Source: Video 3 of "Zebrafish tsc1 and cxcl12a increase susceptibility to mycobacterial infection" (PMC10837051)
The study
The authors lower miR-126 in zebrafish embryos by injecting an antagomiR at the single-cell stage, infect embryos with Mycobacterium marinum, and examine bacterial burden, immune cells and cell death. They also film macrophages in embryos with a sterile wound and no infection.

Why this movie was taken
It is the control for the sterile tail fin wounding assay, paired with a separate movie of a miR-126 knockdown embryo. The embryo is Tg(mfap4:turquoise), in which macrophages are fluorescent (shown in magenta), and is labelled "scramble control", meaning it received a scrambled sequence instead of the miR-126 antagomiR. Single panel; the caption places the tail wound at the right edge of the field of view. No other marker is described. The printed clock runs from 00:00 to 23:00 hpw (presumably hours post wounding), over 301 frames; the frame interval is not stated for this movie. Scale bar 100 µm.

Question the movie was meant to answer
Where are the macrophages in a control embryo after a sterile tail wound, and does their number near the wound change over time?

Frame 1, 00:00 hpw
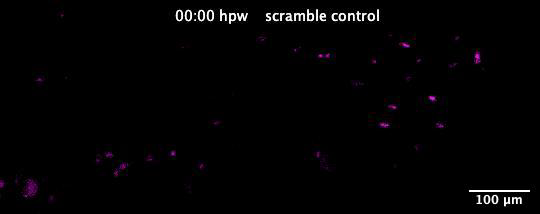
The system is the cut tail of a zebrafish embryo, where damaged epithelium and underlying tissue must seal without infection while innate immune cells move in. Only macrophages are visible, through the mfap4 reporter; the fin fold, vessels, neutrophils and the wound margin itself are unlabelled. In other zebrafish wounding studies, injured cells release hydrogen peroxide, ATP and chemokines, neutrophils arrive first, and macrophages build up over hours, clearing debris and helping to resolve inflammation and support regrowth. This embryo received a scrambled sequence, so its macrophages set the baseline for judging whether lowering miR-126 changes recruitment in the absence of bacteria.

At the start of the clock, macrophages are spread sparsely along the tail. Roughly a dozen lie within about 250 µm of the wound end, several of them bright and compact or slightly elongated, yet they form no dense line along the wound. Another loose group sits farther toward the trunk, along one side of the tail, probably in or near the caudal haematopoietic tissue, which could supply recruits. A single frame cannot separate macrophages already resident in the fin from early arrivals, especially if filming began some time after the cut.

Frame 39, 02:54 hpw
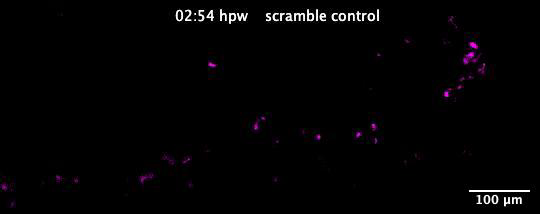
Macrophages are now gathering at the wound end, so the control embryo has begun recruiting them within three hours on this clock. One to three cells mark the site at 00:27, a few more hold there through about 01:30, and by 02:27 to 02:54 roughly eight bright bodies, some touching, form a band about 100 µm long along one side of the tail tip.

The fin region just trunkward is emptier than at the start, while the total within about 250 µm is similar. Much of this early accumulation is therefore probably nearby cells converging, perhaps up gradients of damage signals or chemokines, rather than a large influx from afar. Other macrophages now form a loose string from the trunk-side group toward the wound, consistent with further supply, though individual paths cannot be followed securely. One bright mid-tail cell barely advances after about 02:00, so not every macrophage is heading there. Whole-field brightness fluctuates, especially at 00:27, making exact counts unreliable.

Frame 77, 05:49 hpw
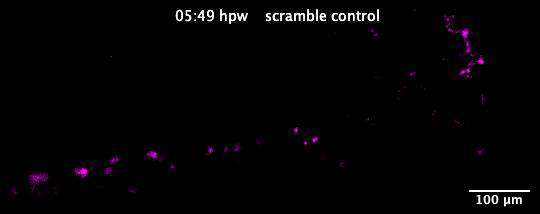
Macrophages keep travelling from the tail toward the wound, yet the cluster there persists without growing clearly. The best evidence is an isolated cell along the tail edge opposite the trunk-side string: it advances in nearly every sampled view and ends about 260 µm closer to the wound, averaging roughly 1.5 µm/min. It appears to be the mid-tail cell I called nearly stationary, so that was probably a pause rather than a failure to respond.

At the tip, cells rearrange from a patchy band into a connected-looking string about 100 µm long by 05:49, perhaps by crawling along the damaged margin, though touching cells and extended protrusions cannot be separated. Several macrophages approach within about 100 µm around 05:22; some may have joined by 05:49, while others dim or leave focus.

Traffic along the string divides. Nearer the wound its cells advance at roughly 1.5 µm/min, but in the half nearer the trunk they mostly move the other way: one crawls about 100 µm trunkward between 04:31 and 05:31. The trunk-side group also gains signal after about 04:50, so it probably receives cells from the tail and is not simply a source of recruits. A nearly steady wound count could reflect arrivals balanced by departures, or simply limited entry.

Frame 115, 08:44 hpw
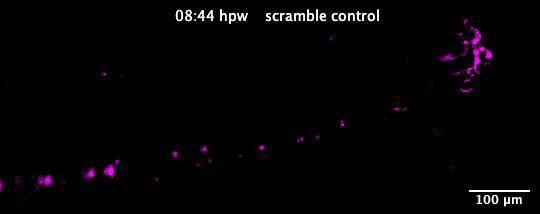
Recruitment now outpaces loss, and macrophages build up at the control wound. Their signal area more than doubles between 05:49 and 06:49, when the thin string becomes a dense, branching group. It then gains more slowly and holds through 08:44, spanning roughly 120 µm along the wound end and 80-90 µm back into the tail. This updates my near-steady reading, since the tail macrophages do not brighten in parallel and flicker alone is an unlikely explanation. Overlap prevents a reliable count.

Supply comes from both sides of the tail. The lone cell opposite the string probably joins by 06:49, while macrophages in the string's half nearer the wound advance singly or in pairs at roughly 1.5-2 µm/min. The trunk-side half still runs the other way: one cell moves about 70 µm trunkward from 08:03 to 08:39, and a bright body holds one place from about 07:00. Recruits therefore come mainly from tail cells near the wound, not visibly from the trunk-side group. In other tail-cut larvae, peripheral macrophages likewise reach the wound before haematopoietic ones (PMC6413720).

From 06:49, elongated cells lie just behind the margin, pointing toward it, as expected for macrophages crawling through the fin fold. The later plateau could mean that cells are retained, or that arrivals balance departures.

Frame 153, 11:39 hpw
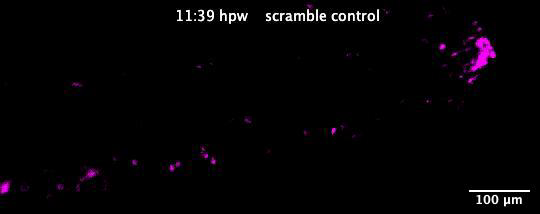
Macrophages at the control wound now pack together rather than spreading farther. The branching network breaks into a ragged arc by 09:44, then closes into a compact mass from 10:39. By 11:39 its core spans about 60 µm along the wound end, with fewer cells strung out beside it. The brightest part of the signal roughly doubles in area while the whole patch grows only slightly, so this mainly shows concentration and retention of macrophages; overlap hides any modest rise in number. They may be converging on debris, or a contracting wound margin may be drawing them together; neither debris nor margin is labelled.

An elongated macrophage about 60 µm behind the mass advances only some 15 µm before holding its position, if it is one cell throughout, so some recruits seem to settle short of the margin. A small group near the wound at 09:12 may have joined by 09:44. Supply continues: after 10:39 a cell on the tail edge opposite the string moves woundward at roughly 1.5 µm/min. The string's trunk-side half stays populated, but its brightest bodies hold their places for an hour or more, and few bright cells now occupy its final approach.

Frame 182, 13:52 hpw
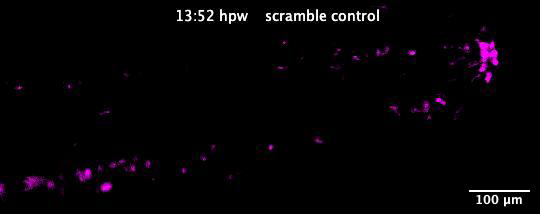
Macrophages keep arriving from both sides of the tail, and the control wound cluster reaches its greatest extent before shrinking back. Its compact mass loosens and widens from about 12:25, when its signal covers roughly a tenth more area than at 11:39, and by 13:06 cells or their extensions surround an unlabelled gap. By 13:29 this has closed again, and at 13:52 the patch is about a fifth smaller than at 12:30: a dense core spans about 50-70 µm along the wound end, with fewer elongated cells trailing behind. The cells therefore remain mobile while held near the margin, perhaps working around debris. Such reversible loosening argues against steady wound contraction as the sole cause of the earlier packing.

The string's final approach, sparse at 11:39, refills: successive cells advance at roughly 2 µm/min, and at 13:52 about four gather some 80-180 µm short of the mass. A looser row lies along the opposite edge, though brightening along the tail at that moment may exaggerate its number. With recruitment continuing, the smaller cluster suggests departures, loss or queuing behind the margin, though tighter overlap could also reduce its area.

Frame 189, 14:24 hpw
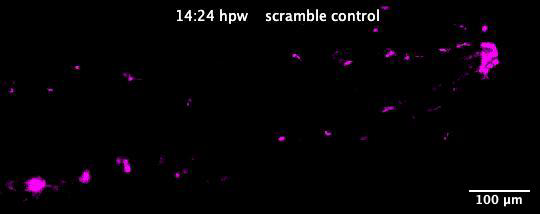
Macrophages leave the staging group behind the control wound, but the main cluster does not visibly enlarge. The four cells at the end of the string touch or nearly touch at 13:57, then draw out into thin profiles pointing toward the wound by 14:06. By 14:24 only a few dim cells remain on that route. Some probably entered the mass; others may have dimmed or left focus, so the queue was temporary. The mass tightens into a core of about 55-60 µm, losing its separate lobe.

Along the opposite edge, elongated macrophages now reach almost to the mass, while cells farther back mostly hold position. Since about 13:30 the macrophages detectable along both edges have risen from roughly 19 to 30, almost together along some 700 µm of tail and without a matching rise at the wound. Crawling at about 2 µm/min cannot fill the tail that fast, so a small shift of embryo or focus probably brought cells already there into view; the row's persistence is not proof of new recruits. The large trunk-side body that brightens to about 40 µm, and the neighbour that fades, may have the same cause.

Mid-string cells slow: one gains only about 20 µm in 32 minutes, suggesting stop-and-go migration.

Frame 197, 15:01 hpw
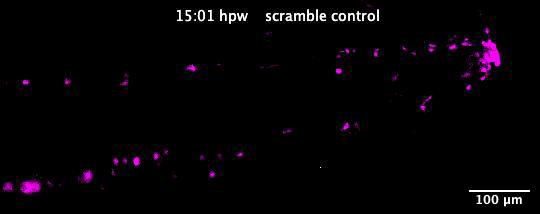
Macrophages keep arriving at the control wound, and the waiting line has shifted from the string's final approach to the opposite tail edge. Cells there close up until about 14:47, then at least three hold roughly 50-125 µm short of the mass through 15:01, with others nearer still. This repeats the earlier temporary queue, so entry to the cluster may be intermittent, though brightness changes make individual paths uncertain.

The mass itself loosens on its trunkward face by 14:56: a dense strip stays at the wound end while smaller bodies fringe it. These could be arrivals, departures or rearranging cells, so net growth is not shown.

String cells still stop and go. One holds its place from about 14:38, a second closes to about 20 µm behind it, and a third gains only some 10 µm. In the trunk-side group, touching bodies resolve into a spaced file, probably by separating and setting off woundward, which would help refill the string. The large body persists, so that region remains populated.

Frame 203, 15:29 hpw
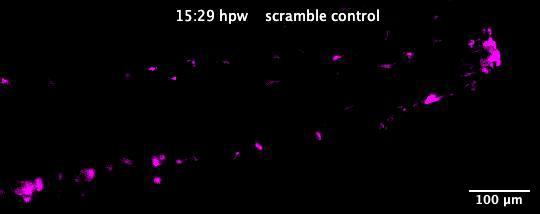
Macrophages empty out of the queue on the opposite tail edge without enlarging the control wound cluster. Two elongated cells lie almost against the mass at 15:15, but by 15:29 only one clear body remains beside it. The mass has fewer trunkward fringe cells and still spans roughly 75 µm along the wound end. Some queued cells probably entered; dimming, focus or departure could explain the rest.

On the string side, one macrophage shows how stop-and-go migration works. It shortens to a compact body at 15:19, extends a thin process woundward at 15:24, then is compact again at 15:29. Its body gains only about 10 µm, so it is probably probing before committing, though its brightening could include a second overlapping cell. A dimmer string cell behind it appears to advance at about 2 µm/min, while another covers only about 1 µm/min.

The large trunk-side body changes outline repeatedly, supporting several overlapping, motile cells, and nearby file cells partly regroup, so their earlier separation was not a lasting departure.

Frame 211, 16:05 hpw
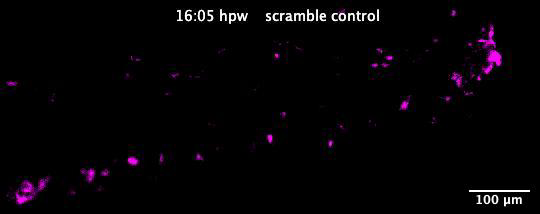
Two macrophages separate just short of the control wound, confirming that the bright string-side body was an overlapping pair. It splits at 15:42, and both halves stretch out along the tail at 15:47. The larger cell continues woundward and by 16:01 lies beside the mass, covering roughly 55 µm since 15:29, mostly after 15:52. The smaller one drifts trunkward, and a cell at 16:05 sits some 35 µm behind where it first separated. This is probably the same cell turning back, although a fast step near 16:00 leaves some doubt. Turning back before entry therefore becomes one plausible reason why continued arrivals do not enlarge the cluster.

On the opposite edge, the macrophage beside the mass waits until 15:52, then reaches it by 16:05. Another three or four remain grouped almost 200 µm back. The mass itself thins, leaving a compact core with narrow arms along the wound end, so its resident cells are probably spreading or dispersing rather than accumulating.

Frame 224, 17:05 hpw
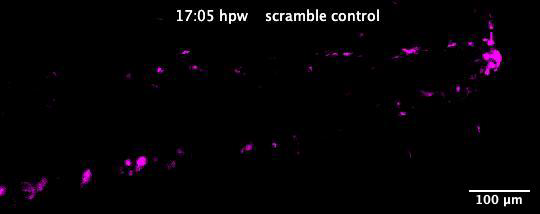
Macrophage traffic near the control wound now looks two-way, with the two tail edges behaving differently. On the string side, the cells appear to move back toward the trunk: the one about 150 µm from the mass retreats some 20 µm by 16:47. Farther back, two mid-string cells seem to shift trunkward by about 35 and 90 µm, if I have matched them correctly. The file nearest the trunk holds position, so this is not whole-tail drift, and a gap of roughly 150 µm opens between mid-string and the near-wound cells. Reverse migration from the wound is known in other zebrafish injuries (PMC7604347), but the near-wound cell probably turned back before entering the mass and the others were not traced from it, so this could equally be patrol. Either way, the string is not simply a supply line.

The cell that reached the mass on this side breaks into scattered bodies, probably overlapping cells dispersing. On the opposite edge, one macrophage pauses until 16:33, advances about 35 µm, then stretches toward the wound, with others ahead and behind.

The core persists without growing, while a thin arm lengthens along the wound end until 16:47-16:56, then thins and fragments.

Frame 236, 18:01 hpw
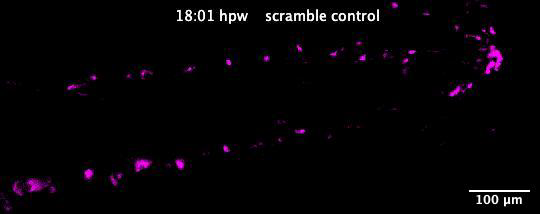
The control wound cluster loosens, with macrophages probably dispersing from the mass rather than arriving in a net wave. Between 17:24 and 17:42 the core thins as roughly six to eight small bodies appear up to about 50 µm trunkward of it. At least one comes from outside: a cell from the opposite edge touches the mass by 17:24. By 18:01 most of the fringe has dimmed or moved off, leaving a curved core still about 50 µm across, so some cells stay at the margin while others turn over.

From 17:42, dim cells lie off the string-side end of the core, and by 18:01 two or three bright ones sit about 60 µm from it. They could be leaving or gathering to enter. Behind them the string's final approach has almost emptied, though faint elongated cells reoccupy mid-string by 17:51. The opposite edge becomes an evenly spaced file with two-way movement: far from the wound, one macrophage crawls about 55 µm trunkward from 17:33 to 18:01, at roughly 2 µm/min. It was not traced from the wound, so it may be patrolling.

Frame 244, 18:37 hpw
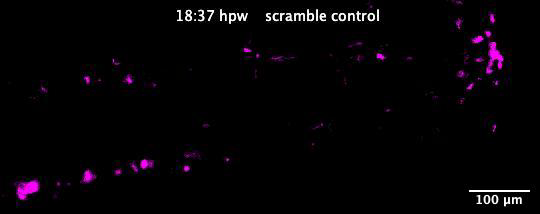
Macrophages spread around the control wound cluster rather than joining it in one group. The bright cells waiting on the string side bunch together by 18:14, stretch toward the core by 18:19, and break by 18:24 into a row of small bodies leading up to it. At 18:37 several remain about 45-70 µm from the core, so any entry is at most partial. On the opposite flank, separate compact cells persist from 18:14, forming a loose halo. The core rearranges but still spans about 50 µm along the wound end, which suggests a retained group surrounded by mobile cells.

The file on the opposite edge loses its even spacing. The macrophage already crawling trunkward there retreats a further 25 µm or so by 18:37, more slowly than before. One nearer the trunk gains roughly 20 µm by 18:14, if the stretched and rounded profiles are one cell, then holds through 18:37, showing stop-and-go movement again. The string's final approach stays sparse, so few visible recruits are coming that way. In the trunk-side group, two bodies separate at 18:19-18:24 and touch again by 18:33, probably neighbouring cells jostling in place.

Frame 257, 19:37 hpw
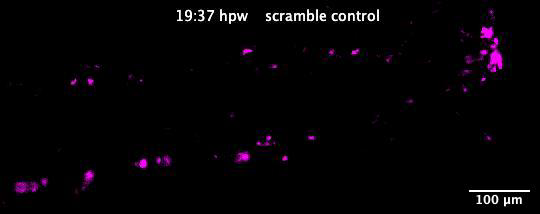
Macrophages on the edge opposite the string now move back toward the trunk, the clearest support so far for reverse migration. One near the trunk end stretches into a thin profile at 18:56, continues trunkward at about 1.5 µm/min, and apparently leaves the field by 19:37. Others behind it seem to retreat more slowly, while a bright mid-edge cell and the large trunk-side body stay put, so tissue drift is unlikely. None of these cells was traced from the wound, so they may be patrolling rather than returning from it.

At the wound, the loose halo thins after 19:10 and bodies close up along the margin. By 19:37 a second compact lobe adjoins the core, making a band about 75 µm long, so this is probably regrouping rather than net recruitment. A gap of roughly 120 µm remains on the opposite edge's final approach.

Mid-string refills, mainly by 19:28. One cell holds its place from 19:10, but the abrupt appearance of others leaves their direction and source uncertain.

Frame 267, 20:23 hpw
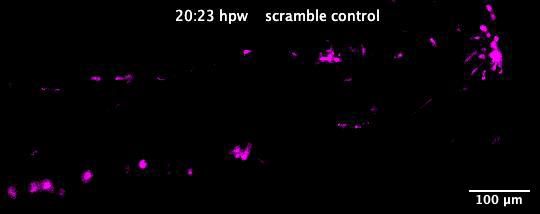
Macrophages keep redistributing along the control wound instead of adding clear net mass. The second lobe breaks into compact cells filed along the margin by about 19:51, so the band now spans roughly 110 µm. From 20:14 thin profiles fan out trunkward from the core, either extended processes or elongated cells arriving or leaving.

Traffic remains two-way. On the string side, one macrophage pauses until 19:51, stretches to about 40 µm and crawls woundward at roughly 2 µm/min until 20:14, then thins and dims. Behind it, mid-string neighbours draw into a clump. On the opposite edge nearer the trunk, two cells about 30 µm apart at 19:42 part company: one crawls about 30 µm trunkward, while the other, which had been retreating, turns and gains about 50 µm toward the wound.

Farther along that edge, cells gather about 260 µm from the wound into a branching group, then a compact cluster by 20:23. One appears to come from the trunk side and others to move back from the wound side. They may be sharing a local cue, perhaps debris, but none is labelled. A bright mid-edge cell stays put, arguing against tissue drift.

The large trunk-side body resolves into a row of cells by 20:14, confirming overlap.

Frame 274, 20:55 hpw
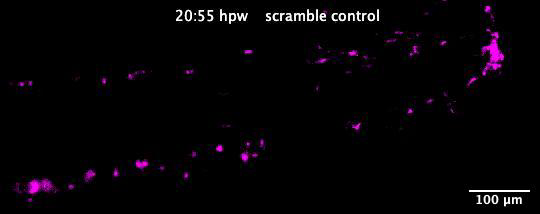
Macrophages disperse from temporary gatherings along both sides of the tail, while those at the control wound contract back into a core. The trunkward fan persists until about 20:42, then thins; by 20:55 the core spans about 60-70 µm, with one elongated cell trailing from its string-side end. The fan's cells or processes may have been drawn in, so tighter packing does not show net recruitment.

The cluster on the opposite edge lasts only minutes. It loosens into elongated cells, then splits by 20:46: one holds its place while another crawls woundward at roughly 2-3 µm/min. Any shared cue was therefore brief or weak, which makes lasting debris less likely.

On the string side, the bright clump resolves into several bodies, one apparently drifting trunkward. The sparse final approach refills with three or four small cells within about 150 µm of the core, but their direction is unclear. Nearer the trunk, a round body becomes two-lobed from 20:32, either two touching cells or possibly a division.

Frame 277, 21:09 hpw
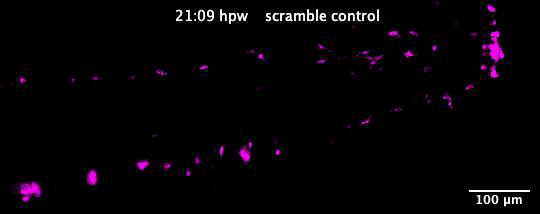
Macrophages on the edge opposite the string are crawling toward the control wound. Three well-spaced cells nearer the trunk each gain about 20-40 µm at roughly 1.5-2.5 µm/min. One is probably the cell that turned round just after 19:42, so its woundward run has lasted well over an hour. Bodies in the trunk-side string hold position, so this is probably crawling rather than tissue drift. Nearest the wound on the same edge, one cell edges about 15 µm away, so traffic remains two-way. The string shows the same mixture: two elongated cells approach each other, narrowing their gap from roughly 90 to 50 µm.

At the margin, the core loosens into compact bodies filed along the wound end without clear net gain, and the trailing cell stays outside.

Near the trunk, a small macrophage probably crawls to a larger neighbour by 21:00, forms a dumbbell with it at 21:05, and is indistinguishable from it by 21:09. Overlap is likeliest; engulfment or fusion cannot be excluded. The two-lobed body has not separated, so division remains unsupported.

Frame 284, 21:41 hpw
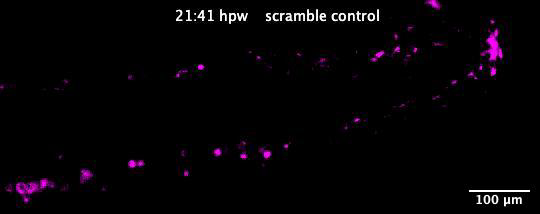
Macrophages keep turning over around the control wound without net accumulation. On the string side, one pauses, then gains roughly 30 µm, and with its neighbours forms a short row reaching the core's end by 21:41. At the opposite end, an outlying cell apparently leaves the field by 21:32, while the core closes to about 50-60 µm. The detectable wound signal falls by roughly a tenth, so departures may slightly exceed arrivals, unless tighter overlap hides cells.

The opposite edge is again mixed: the cell nearest the trunk retreats at roughly 2 µm/min until lost after 21:18, and the next probably follows more slowly. Closer to the wound, a branching group compacts by 21:18-21:28, then splits and stretches, so encounters remain brief.

Near the trunk, a round body sheds a smaller cell at 21:18, which moves about 25 µm woundward by 21:37 before fading. Their unequal sizes favour separating neighbours over division. The large trunk-side group again resolves into several bodies, some ring-like, perhaps because vacuoles or nuclei exclude reporter.

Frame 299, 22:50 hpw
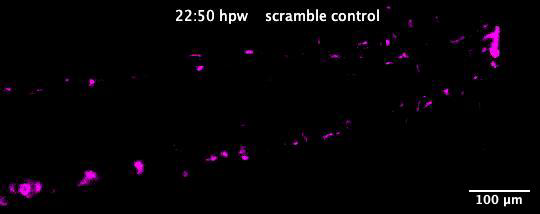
Macrophages keep circulating around a retained core at the control wound, which neither grows nor clears late in the sequence. The core tightens into a strip about 55 µm long, while a flank cell hovers roughly 50 µm away. The short row that had reached its string-side end breaks up. By 22:14 a macrophage occupies a position about 130 µm out, where it stays until 22:41. A body roughly 30 µm closer at 22:50 may be that cell moving on.

Farther back, a mid-string macrophage gives fairly traceable evidence of reverse movement: it crawls about 55 µm trunkward from 22:14, at roughly 1.5 µm/min. Another had joined a stationary neighbour from the wound side by 22:04. Two bright cells on the opposite edge barely move, so drift is unlikely, while that edge's near-wound group stretches and scatters without clear net advance.

Near the trunk, a dumbbell draws into one body by 22:27, favouring overlapping neighbours over division. The large group turns solid, then ring-like again, probably through changing overlap or focus.

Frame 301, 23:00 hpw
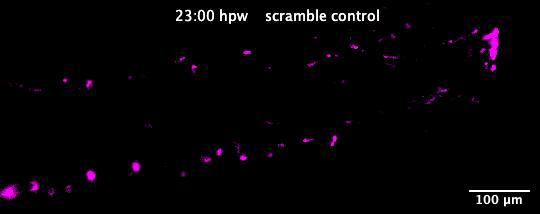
Macrophages still leave and move around the retained core as the control sequence ends. The core stays a strip about 50-55 µm long, while a small body beside its opposite-edge end shifts some 15 µm trunkward, probably a departing cell. Farther back on that edge, one macrophage crawls trunkward at about 2 µm/min while a bright cell nearby stays nearly still, which is consistent with reverse migration, though its origin was not traced.

On the string side, the body I thought might be moving on holds its place as a neighbour closes behind it. Mid-string, small cells appear in a former gap, though their source is unclear. Near the trunk, the large group separates into two bright and two dim bodies, while the next cell retracts its tail and rounds up without advancing.

Overall, macrophages built up at this sterile wound steeply from about 6 to 8 hpw and covered most area near 12:30. Their detectable signal then shrank slowly, to about 40% below that maximum by 23:00, although the rest of the tail did not dim. Some clearance is therefore likely but incomplete, and overlap prevents a true count.

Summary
A cut tail fin draws in macrophages, which in other zebrafish wounds clear debris and help resolve inflammation. In this scramble control embryo, mfap4-labelled macrophages begin scattered, with no dense wound group at 00:00. Within three hours several gather at the wound, probably nearby cells converging first. The cluster grows steeply between about 06:00 and 08:00, packs together by 10:39-11:39 and covers most area near 12:30. Recruits crawl along both tail edges at roughly 1.5-2 µm/min with pauses. The trunk-side group, probably in or near the caudal haematopoietic tissue, is not a simple supply line: from about 03:00 to 09:00 cells in that half of the string mostly crawl trunkward, and later its brightest bodies hold fixed places for hours. In other tail-cut larvae, peripheral macrophages reach the wound earlier than haematopoietic ones (PMC6413720).

From about 13 hpw the cluster repeatedly loosens and tightens while its signal slowly declines. Overlapping cells separate near the wound around 15:42, one probably turning back, and from 16-17 hpw movement is two-way on both edges. At 20:23 cells or processes fan out from the core; by 23:00 a compact strip remains. The cluster also shifts some 15-20 µm outward between about 9 and 20 hpw while trunk-side bodies stay put, perhaps as the fin regrows. Damage signals, debris and the wound margin are unlabelled, so what holds the cells there is unknown.

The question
The movie answers in large part. Macrophages occupy the wound end, both tail edges and the trunk-side region, while the tissue between the edges stays sparsely populated. Near the wound, the area of macrophage signal rises about tenfold, from scattered cells (about 200 µm²) through about 500 µm² at 05:49 and 1250 µm² at 06:49 to a maximum near 1900 µm² at about 12:30, then falls to about 1100 µm² by 23:00. The rest of the tail does not dim over that time, so general fading does not explain the decline. Sustained numbers from 6 to 24 hours are also reported after tail transection elsewhere (PMC7604347). Exact numbers are not resolved, because cells overlap and can leave focus; tighter packing could account for part of the late fall. A near-simultaneous jump in visible tail cells around 13:30-14:00 is probably a shift of focus or embryo, not recruitment. One control embryo cannot show whether miR-126 knockdown changes recruitment.

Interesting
1. A retained core persists while surrounding macrophages come and go. Some cells may settle to clear debris or support repair, or all may exchange gradually. Persistence is clear; individual residence is not. Photoconverting core macrophages and tracking them, with a debris marker, would test this.

2. Macrophages queue behind the cluster and then disperse, notably at 13:52-14:24 and 14:47-15:29. Entry may be limited by crowding or pulsed signals, or cells may simply pause by chance. Confidence is moderate for queuing, low for cause. Three-dimensional tracking with a hydrogen peroxide or calcium reporter could distinguish these.

3. Macrophages move both ways along the tail edges. Trunkward crawling is already present in the string's trunk-side half by about 04:30, while the wound is still recruiting, and on the opposite edge a cell retreats from about 17:30 to 19:40 and then probably turns back toward the wound. Much of this may be patrol by cells that never reached the wound; some could be reverse migration from it. Reversal is well supported; wound origin is unproven. Photoconversion at the wound, an uncut control, and vessel and fin-fold markers would separate these and show whether the edges are preferred routes.

